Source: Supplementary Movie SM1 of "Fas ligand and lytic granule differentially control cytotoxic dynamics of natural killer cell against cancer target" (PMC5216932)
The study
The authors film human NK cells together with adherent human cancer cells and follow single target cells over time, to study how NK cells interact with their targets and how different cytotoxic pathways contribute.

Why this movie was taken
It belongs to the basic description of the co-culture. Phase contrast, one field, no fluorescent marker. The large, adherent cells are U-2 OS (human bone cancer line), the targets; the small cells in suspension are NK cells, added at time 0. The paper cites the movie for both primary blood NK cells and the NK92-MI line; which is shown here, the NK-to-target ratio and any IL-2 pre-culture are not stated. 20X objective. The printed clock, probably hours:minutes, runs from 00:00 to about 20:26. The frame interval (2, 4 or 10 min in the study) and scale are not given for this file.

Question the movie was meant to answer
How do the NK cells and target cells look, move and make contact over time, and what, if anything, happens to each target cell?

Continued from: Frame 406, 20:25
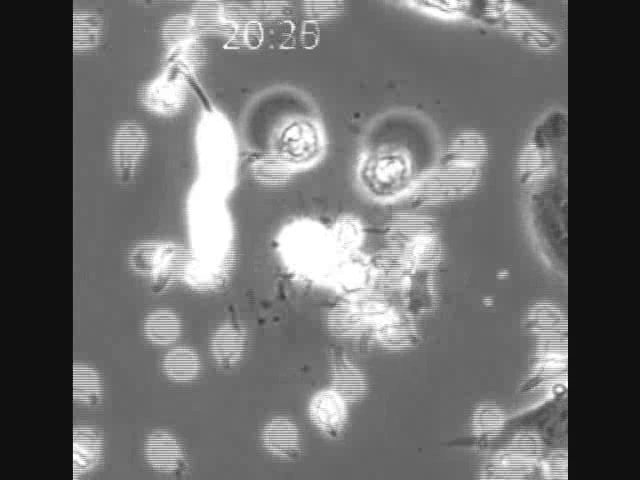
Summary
Motile NK cells repeatedly sample adherent U-2 OS targets, and most contacts end without visible harm. At 00:00 the NK cells are mostly round and the four central targets spread. Over the next hours NK cells crawl along target borders and, as phase-dark flattened bodies, probably beneath targets; one stays between two targets for about 4.5 h while targets keep migrating. The lower-right target collapses at 08:55-09:05 and the middle one at 13:20-13:30, leaving a refractile mass in which they cannot be separated.

A peripheral target rounds and probably divides at 11:10-12:00. The left and upper targets round at 12:30-13:00 and divide at about 13:40-13:55; their four daughters are spread by about 14:30. NK cells crowd these daughters, which contract one after another between 16:05 and 17:55. Two balloon by 18:10 and 18:50, leaving a granular remnant in a pale envelope, probably secondary necrosis with membrane failure. The other two remain contracted and refractile. At least two peripheral targets are still spread at 20:25, despite NK contact.

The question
Partly. The movie clearly shows how the cells look, move and meet: round NK cells at 00:00, crawling along borders at 03:15, tailed and clustering at 12:10. It follows fates well: division by 13:55, contraction at 16:05-17:55, ballooning by 18:50, and final states at 20:25. Death is convincing for the two ballooned daughters, probable for the other two and for the lower-right and middle originals. Rounding alone misleads here, since two central targets rounded to divide. NK killing is the likeliest cause, but without an NK-free control in this movie, it remains an inference. Overlapping visits prevent naming a killer, and unlabelled morphology cannot separate granule from death-receptor killing. In other work with primary NK cells, U-2 OS cells died mostly without granzyme B activity, attributed to death ligands (PMC8323222).

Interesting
1. The two ballooned daughters are sisters from the upper target, and the two refractile ones sisters from the left. Sisters may inherit similar death-pathway components, or neighbours may simply share NK exposure. Confidence in the explanation is low, with only two pairs. Test by lineage tracking with granzyme B and caspase-8 reporters plus a membrane-integrity dye.

2. All four daughters contract about two to four hours after division, although their mothers tolerated hours of contact. Early G1 cells may be more vulnerable, or damage and NK activation may accumulate. Against G1 alone, a cell that re-spread after the peripheral division at about 12:00 was crowded by NK cells soon afterwards and stays spread for over eight hours. The timing is clear, the cause uncertain. Test with a cell-cycle reporter, adding NK cells at defined times after mitosis.

3. NK cells change from mostly round to often tailed by about 8-10 h, before the main wave of deaths, and are most elongated at the end. They may be adapting to the substrate or being primed by targets. The shape change is clear though not steady, its link to killing speculative. Test by filming NK cells alone, then transferring pre-exposed and fresh NK cells onto new targets.

